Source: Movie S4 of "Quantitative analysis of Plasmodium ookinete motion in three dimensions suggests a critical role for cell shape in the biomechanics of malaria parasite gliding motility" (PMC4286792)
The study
The authors film and track Plasmodium berghei ookinetes, the motile stage that colonises the mosquito midgut, and describe their movement numerically in 3D, mostly in a Matrigel assay.

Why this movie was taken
To compare movement in Matrigel with movement in mosquito tissue. An Anopheles stephensi midgut was dissected 18 h after an infected blood meal and imaged in a slide chamber. Parasites constitutively express GFP (green); no drug or mutation is stated. Blood meal and immature parasite stages may add green background. The single panel is a 3D Imaris view of a confocal stack (20x objective, about 40 µm deep, one stack about every 2 s). Coloured lines are computed tracks, coloured by time (blue/purple early, yellow/white late); they seem to be drawn in full from the first frame. Printed clock 0 to about 10 min 5 s. Scale bar 50 µm.

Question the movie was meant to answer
Do ookinetes move in midgut tissue, and what paths do they follow?

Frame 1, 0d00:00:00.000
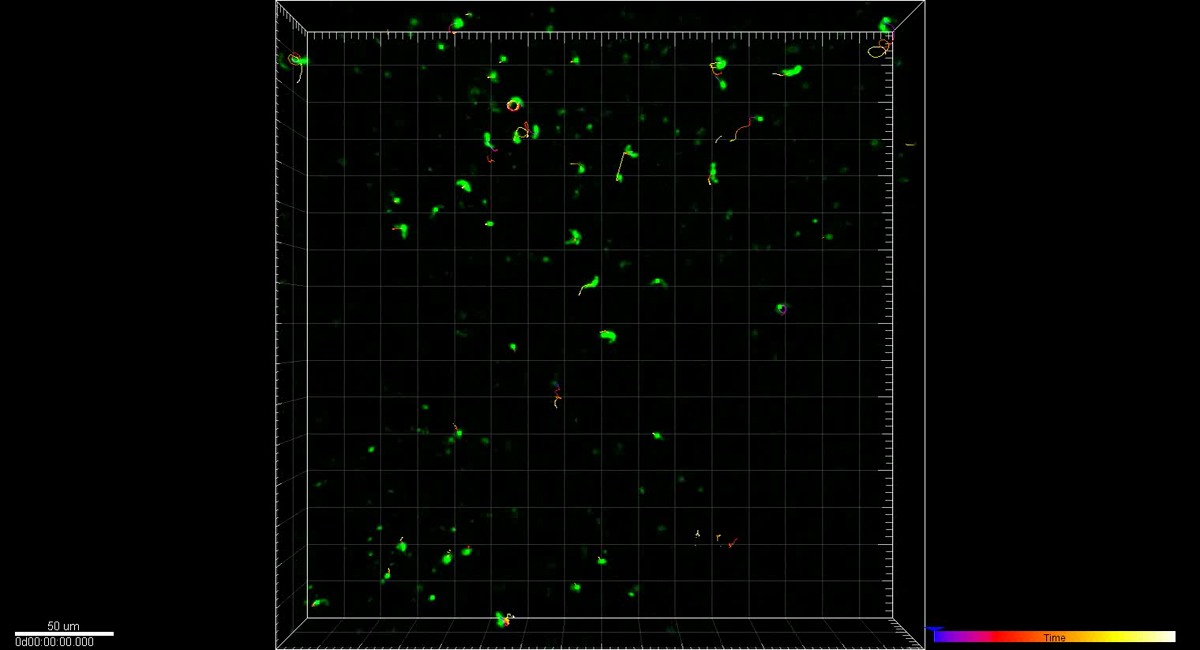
The actors are Plasmodium berghei ookinetes, single motile cells that must leave the blood meal, cross the Anopheles midgut epithelium and settle under its basal lamina as oocysts. They have no cilia or flagella. In other work, they glide by secreting adhesins such as CTRP from micronemes, while a myosin A motor anchored in the pellicle pulls on short actin filaments coupled to those adhesins, driving the cell forward. At 18 h after feeding, many should be mature and some beginning to invade. The experiment asks whether they glide in real tissue, and along what paths.

At time zero, parasites lie scattered and mostly separate. Several are curved, elongated bodies roughly 8–12 µm long, the shape of mature ookinetes. Smaller round spots may be immature or unconverted stages, blood-meal background, or ookinetes seen end-on or partly out of focus. The gut is unlabelled, so I cannot tell lumen from epithelium, or which cells are invading.

A still frame shows no movement, but the pre-drawn tracks forecast it: tight loops beside some cells, a longer winding path beside another, and only short tracks or none for many. One straight segment joining two bright bodies could be a tracking mislink. Loops of differing shape would argue against simple tissue drift, if the cells follow them.

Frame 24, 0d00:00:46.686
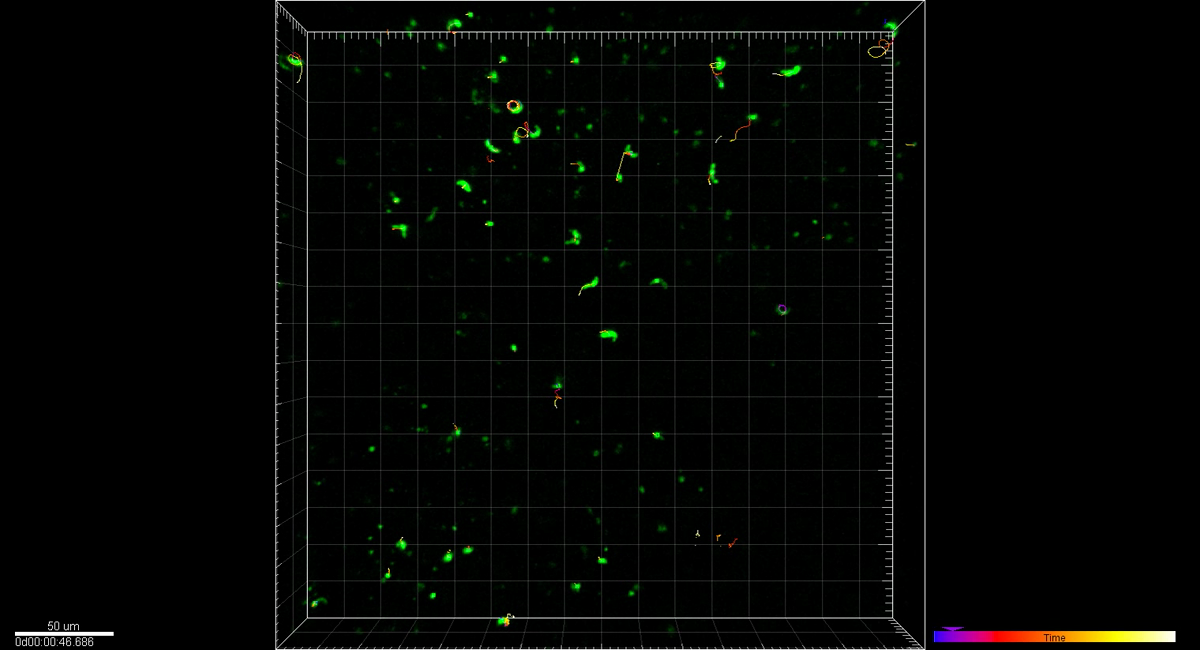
Only some ookinetes are gliding in the midgut, while neighbours stay in place. The parasite on the tight ring in the upper cluster swings around it, from its upper side to its lower side, with its curved body following the arc. Nearby, another slides a few micrometres along its track and ends more curved, and one on the winding path begins to advance. Roughly 3–5 µm in 47 s is in the range reported for ookinete gliding. Several large curved cells in mid-field barely shift, so bulk tissue drift cannot explain these paths.

The crescent shape probably biases actomyosin-driven gliding into a turn; a ring in this view could also be a corkscrew seen along its axis. The lone cell on a small, early-coloured loop circles too, then dims, while a cell farther down brightens. Both are probably changing depth, although rotation or intensity fluctuation could contribute. The stationary cells may be waiting to activate, poorly attached, or obstructed; the frames cannot distinguish these.

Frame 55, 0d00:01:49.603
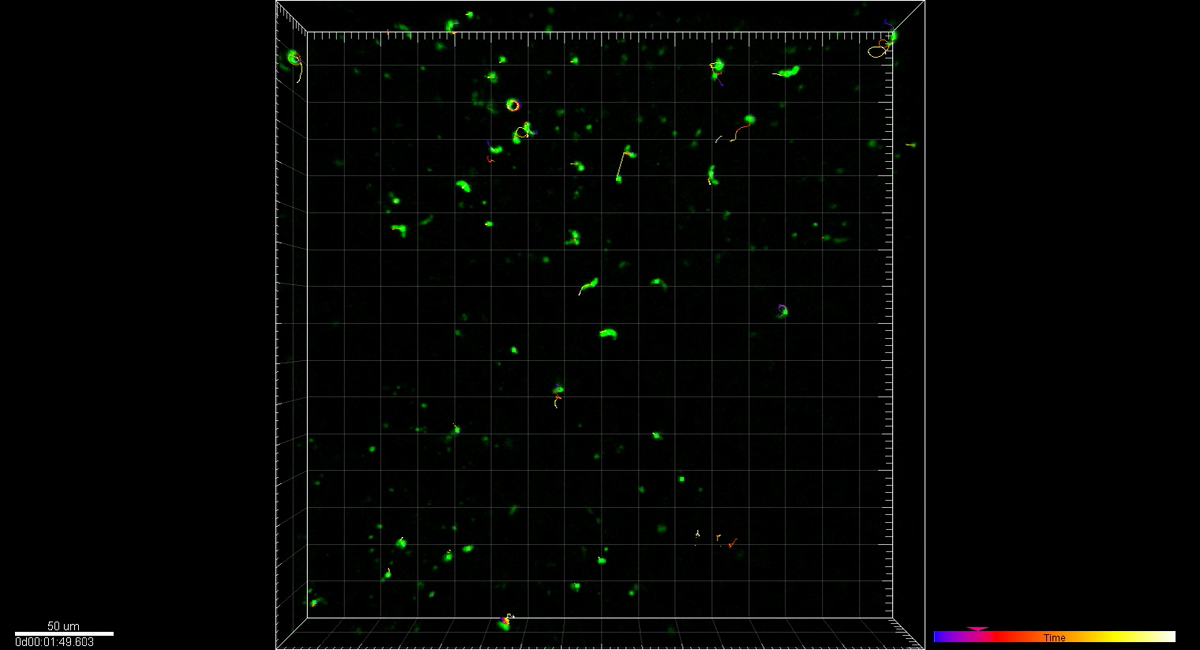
More ookinetes are now visibly gliding, each along its own curve, so motility in the gut looks like a property of individual cells. In the upper cluster, one crescent slides forward along its arc and its neighbour moves onto the loop drawn beside it, both leaving the early part of their tracks behind. Near the upper edge, a small parasite travels about 5 µm toward a larger one in roughly a minute, a typical gliding pace. The ring parasite keeps circling in place.

The lone looping cell swings over the top of its loop and down the far side, brightening again. Its earlier dimming was therefore reversible, which fits a helical or tilted path through depth better than bleaching or death. The cell at the head of the winding path advances little but looks rounder, probably tilting along the viewing axis.

The large mid-field crescents remain parked despite their mature shape, so a curved body alone does not ensure movement. Both bodies joined by the straight line also stay put, leaving a mislink plausible.

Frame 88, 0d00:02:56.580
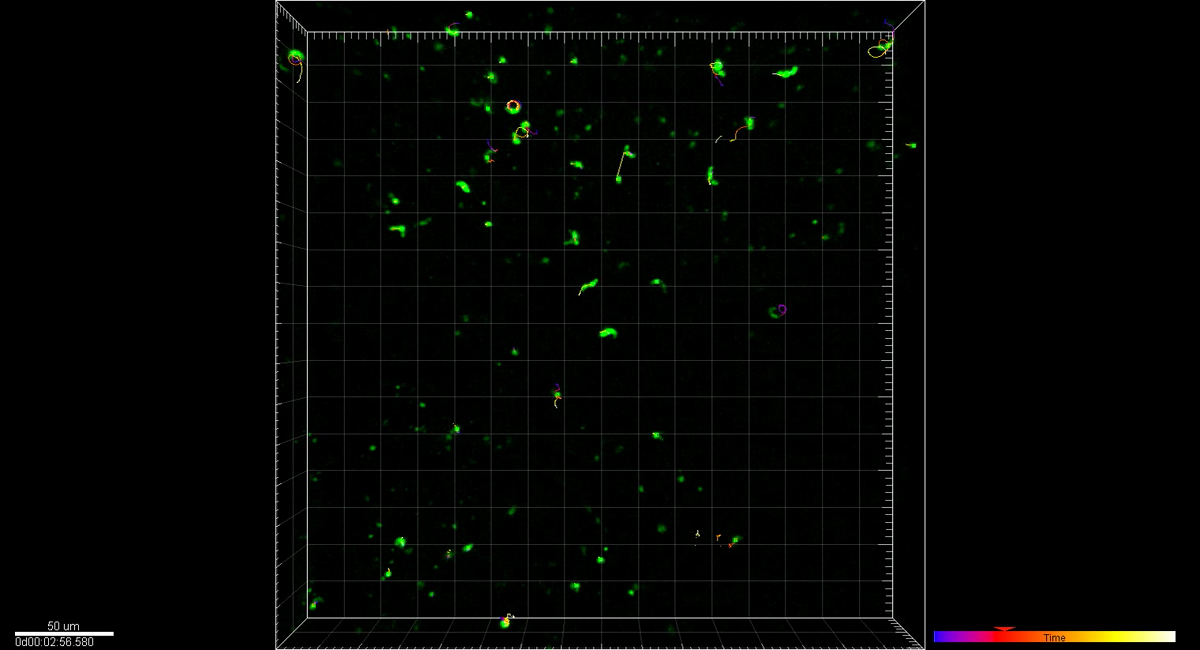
The gliding ookinetes now split into cells that circle in place and cells that change position. The ring parasite keeps travelling round its circle, and is on the lower side at the end, with almost no net displacement. The lone looper also keeps circling: its curved body slides from the lower side of its loop round to one side, on an orbit a few micrometres away from the drawn loop. Its track stops although the cell is still turning, so the end of that track marks lost detection, not arrest. Part of its sudden dimming belongs to the software, which brightens a cell only while it is detected.

In the upper cluster, a crescent slides about 6 µm, rounding up and reappearing as a fainter curved body, and the corner parasite advances toward its loop. Low in the field, a faint parasite glides in and brightens where a mid-coloured track begins, probably by moving or tilting into better view.

The large mid-field crescents still do not glide, and the winding-path cell advances only slightly, so speed differs between neighbours.

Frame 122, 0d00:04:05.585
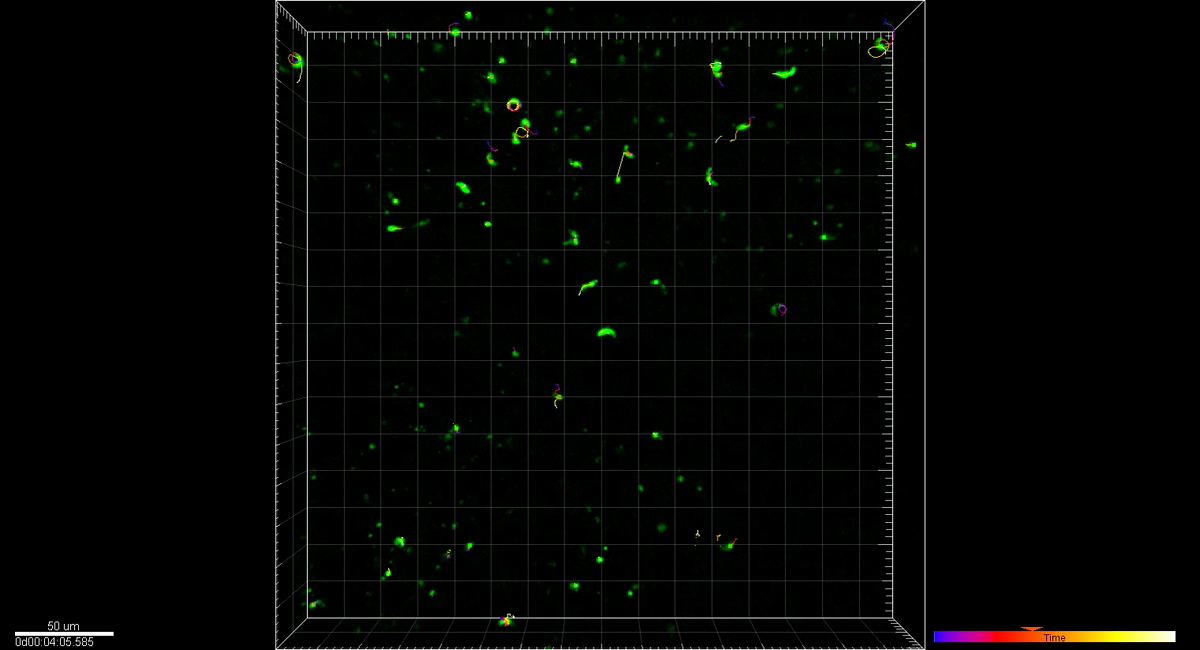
The winding-path ookinete has now switched from slow creeping to gliding. Its rounded body stretches out along the drawn path and advances about 4–5 µm in 69 s, leaving the early part of the track behind. This fits a tilted cell coming to lie in the plane as it moves off, and suggests that slow cells can be pausing rather than incapable, perhaps until adhesins grip the substrate and engage the motor.

The corner parasite stops travelling forward and curls round a small first loop. Low in the field, the parasite that had come into view glides about 5 µm and now shows a crescent shape. The ring parasite is still circling and has moved to the upper side, so its motor remains active without carrying it anywhere.

The lone looper continues round as a faint curved body, from beside its early loop back to its upper side, so it is still circling on a slightly displaced orbit. The lowest large mid-field crescent becomes a smoother arch with little displacement, so it may be flexing or rolling in place.

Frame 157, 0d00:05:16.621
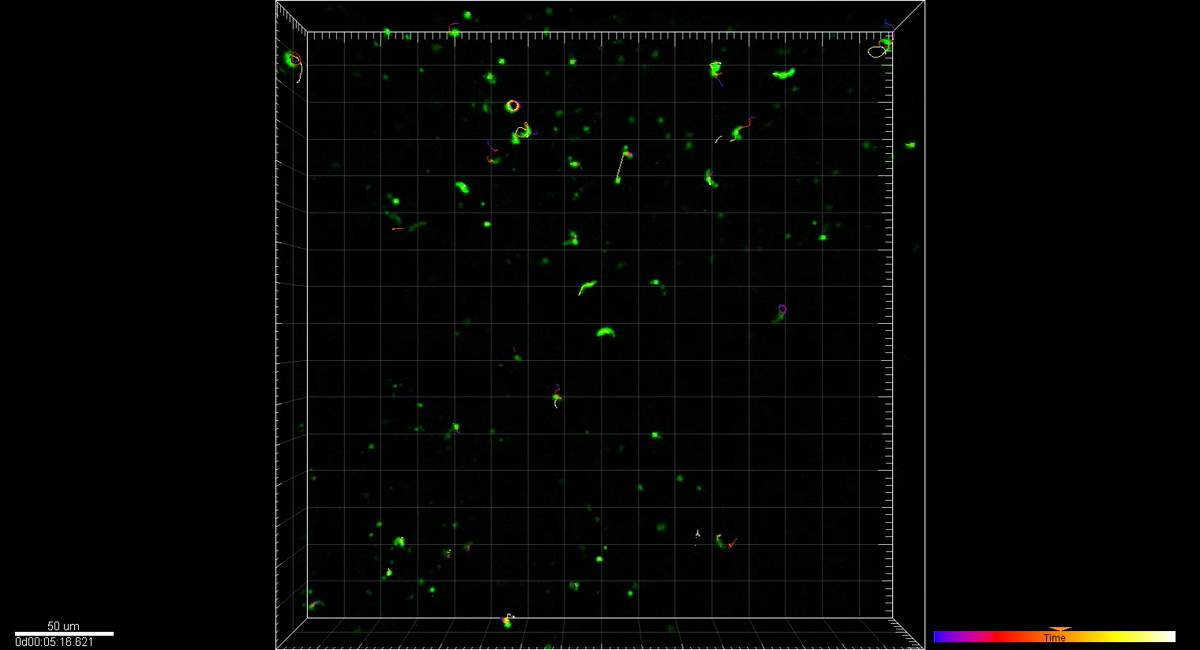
Ookinetes change direction in depth as well as sideways. The parasite on the short straight track left of the upper cluster is compact and nearly still at first. A faint arm then grows from it, and within about 12 s the bright end is gone and a dim curved body lies beside the bare track and moves on. The same cell has probably glided off in a new direction at another depth; part of its drop in brightness comes from lost detection, since the software brightens only detected cells. A crescent in the upper cluster dims in a single step for the same reason, so that fading does not by itself show movement in depth. None of this proves entry into epithelium.

The winding-path ookinete advances another 4–5 µm, turning its body down along the path, so its gliding is sustained. The corner parasite completes its small first loop. The cell beside the ring parasite slides into its drawn loop, while the ring parasite keeps circling. The lone looper makes another pass over the top and down the far side, ending faintly below its early loop: it is still circling while its orbit drifts a few micrometres.

The large mid-field crescents remain parked.

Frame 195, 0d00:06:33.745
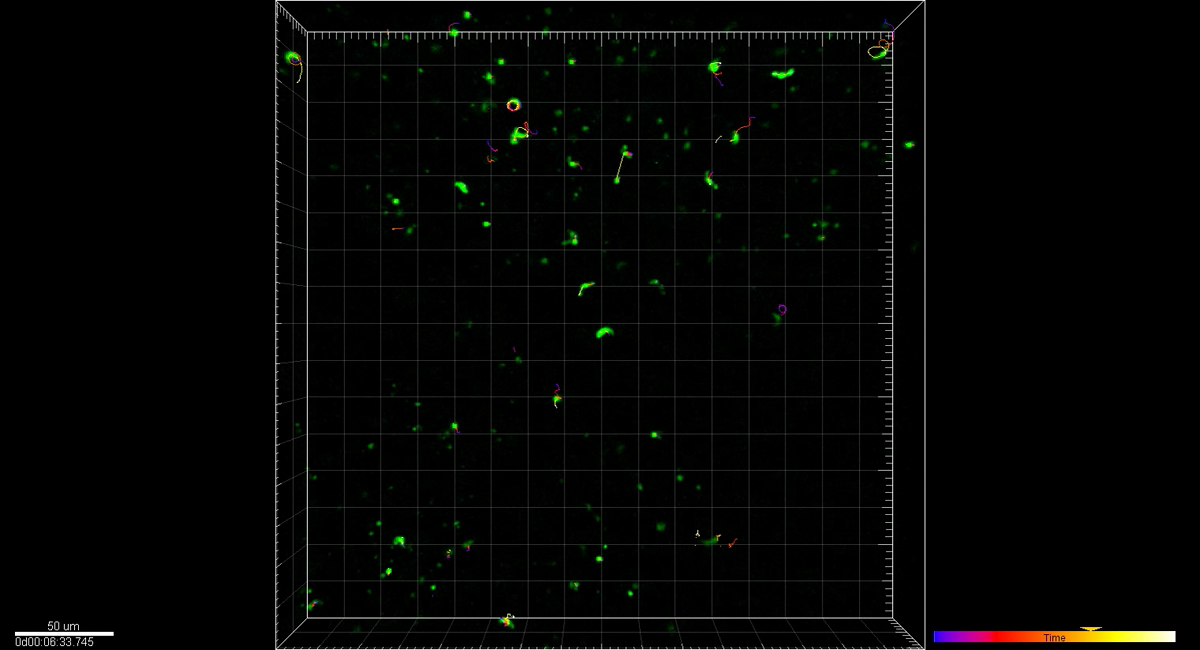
Gliding persists in the same subset of ookinetes, and the corner parasite passes from one turn straight into another: having closed its small loop, it slides onto the wider loop beside it, in the same rotational sense. Turning radius is therefore not fixed within a cell. The winding-path ookinete advances only about 3 µm in 77 s, slower than before. Low in the field, the dim parasite stretches out and slides about 4 µm. The ring parasite keeps circling.

The two large mid-field crescents, parked until now, begin to shift slightly along their own curves. The upper one moves about 2 µm; the lower one tips toward one end late on, which could be slow gliding or rolling.

The lone looper circles just below its early loop, faint and changing orientation as it goes round, on a displaced orbit. On the same side but nearer the upper edge, a faint elongated ookinete works its way between small compact bodies that hold still. One of those compact bodies seems to dim abruptly, but this is the software losing its detection, since its GFP returns to the level it had before it was detected.

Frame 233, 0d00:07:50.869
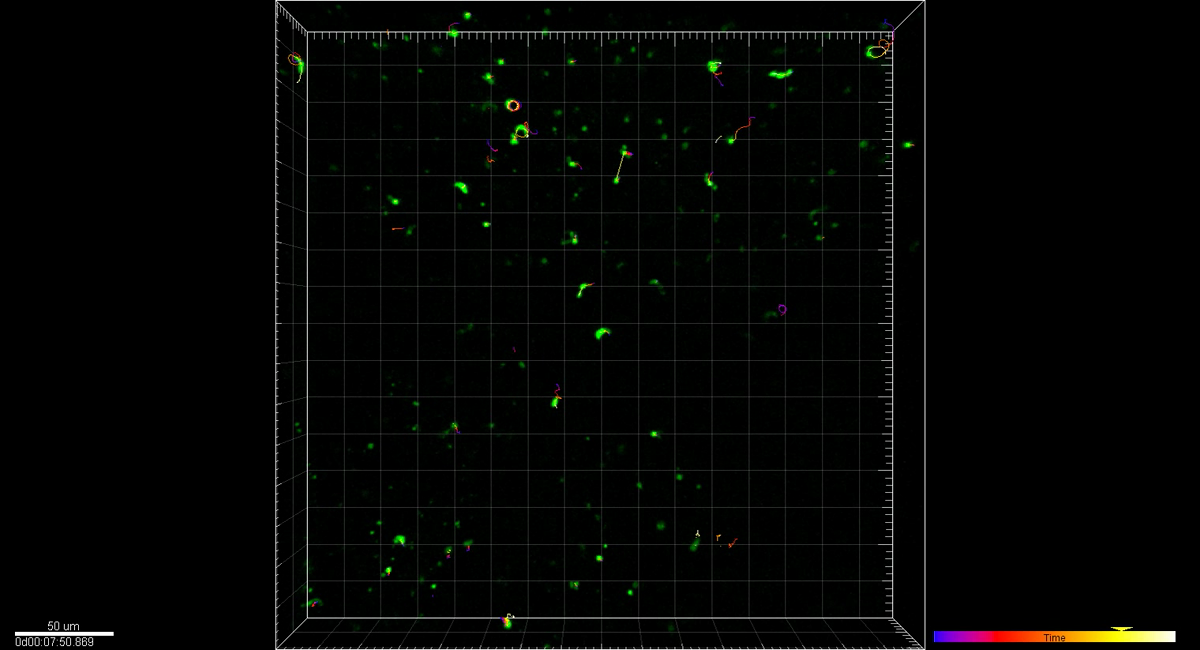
Gliding ookinetes can change from tight turns to straighter travel, so circling need not be a fixed behaviour. At the left edge, a parasite that has been circling leaves its loop and slides about 7 µm out along the straighter late part of its path, its body drawn into an arc. Beside the ring parasite, the neighbour instead curls further round its own small loop, while the ring parasite keeps circling. Altered grip or local obstruction could cause such switches, with the motor running throughout.

Low in the field, the dim parasite glides roughly 9 µm and swings from lying across the field to pointing along it. The winding-path cell manages only about 2–3 µm and looks more compact, so it is slowing or tilting. The upper mid-field crescent slips about 2 µm along its track, favouring slow gliding over rolling.

The lone looper completes another full turn in about a minute and a half, faint and a few micrometres from its early loop. On that side, nearer the upper edge, the faint ookinete slides past one stationary compact body and arcs away beyond it as a clear crescent, while the compact bodies stay where they are.

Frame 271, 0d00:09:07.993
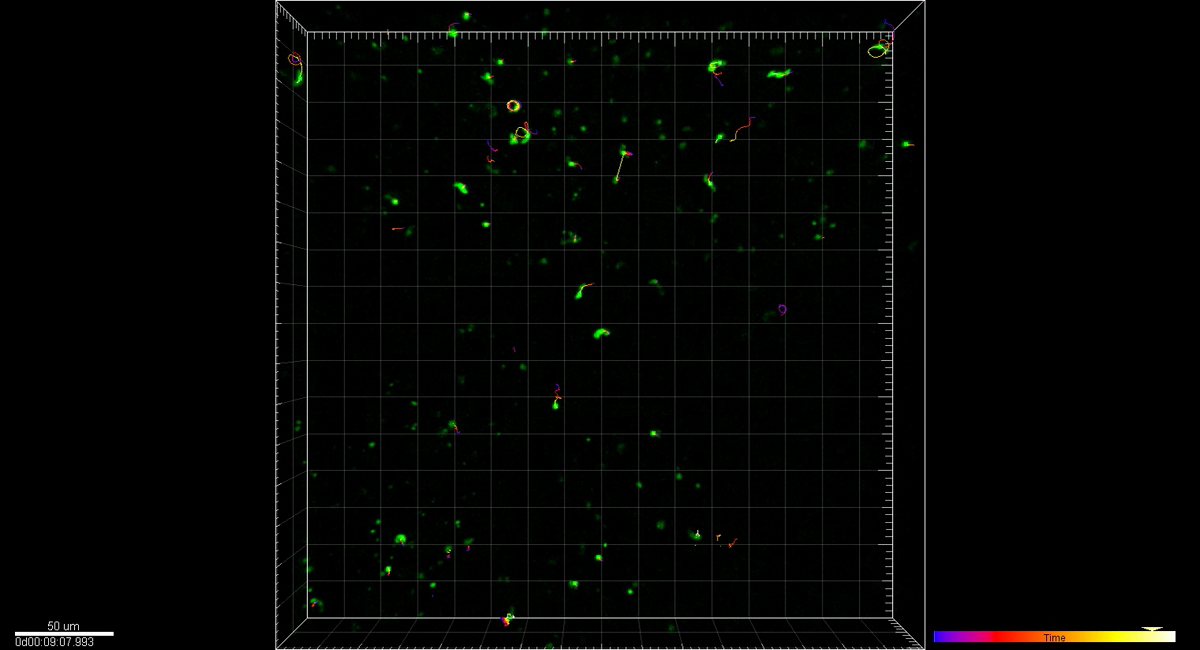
The winding-path ookinete resumes fast gliding, so its slow spell was probably a pause or a tilt. After lingering at the end of its long track, it crosses the gap to the short late segment in about 25 s, covering roughly 6 µm, dim partway and bright again afterwards. The two tracks therefore probably belong to one cell that tracking briefly lost as it changed depth or tilt. Its uneven travel suggests intermittent grip or obstruction more than exhaustion of the motor.

The left-edge parasite slides another 6 µm or so along its straighter late path, so its exit from circling is holding. The corner parasite continues around its wide loop, the ring parasite keeps circling, and its neighbour swings from the upper to the lower side of its own loop. Low in the field, the dim parasite advances about 5 µm and becomes more compact. The upper mid-field crescent bends down along its track and moves about 2–3 µm, so it too is gliding, slowly, while the lower one stays put.

The lone looper becomes very faint but makes another whole turn on its displaced orbit. It may lie deeper than before; fading GFP is also possible.

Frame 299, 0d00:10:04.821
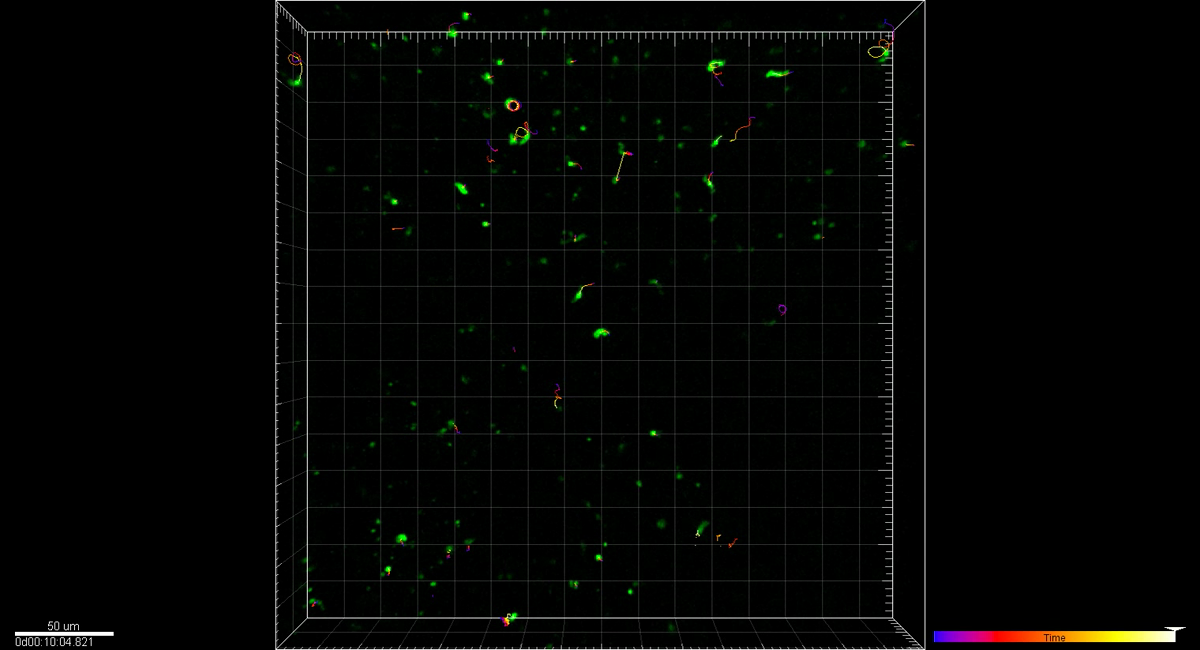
Ookinetes are still gliding as the movie ends, and one almost leaves view at the end of a turn. Below the mid-field crescents, a compact, bright parasite curls round the small hook at the end of its track, narrows, and within about 20 s leaves only a faint trace. Nearby cells keep their GFP, so it has probably glided or tilted out of the imaged depth, although lost detection adds to the drop, lysis is not excluded, and this does not show epithelial entry.

The left-edge parasite moves about 3 µm to the end of its straighter path and curls there, while the corner parasite moves to the other side of its loop. Low in the field, the dim parasite lengthens again, so its compact look was probably tilt, and slides about 5 µm. The winding-path cell keeps gliding, about 4 µm in 57 s, its body drawn out along the path. The ring parasite keeps circling, and so does the faint lone looper, while the mid-field crescents scarcely shift.

Over ten minutes, then, a subset of ookinetes glides in the midgut, mostly along curved paths, with individual cells switching between circling, travelling and slowing down. The cells that circle all do so clockwise in this view, as expected if a shared asymmetry of the cell sets the turn.

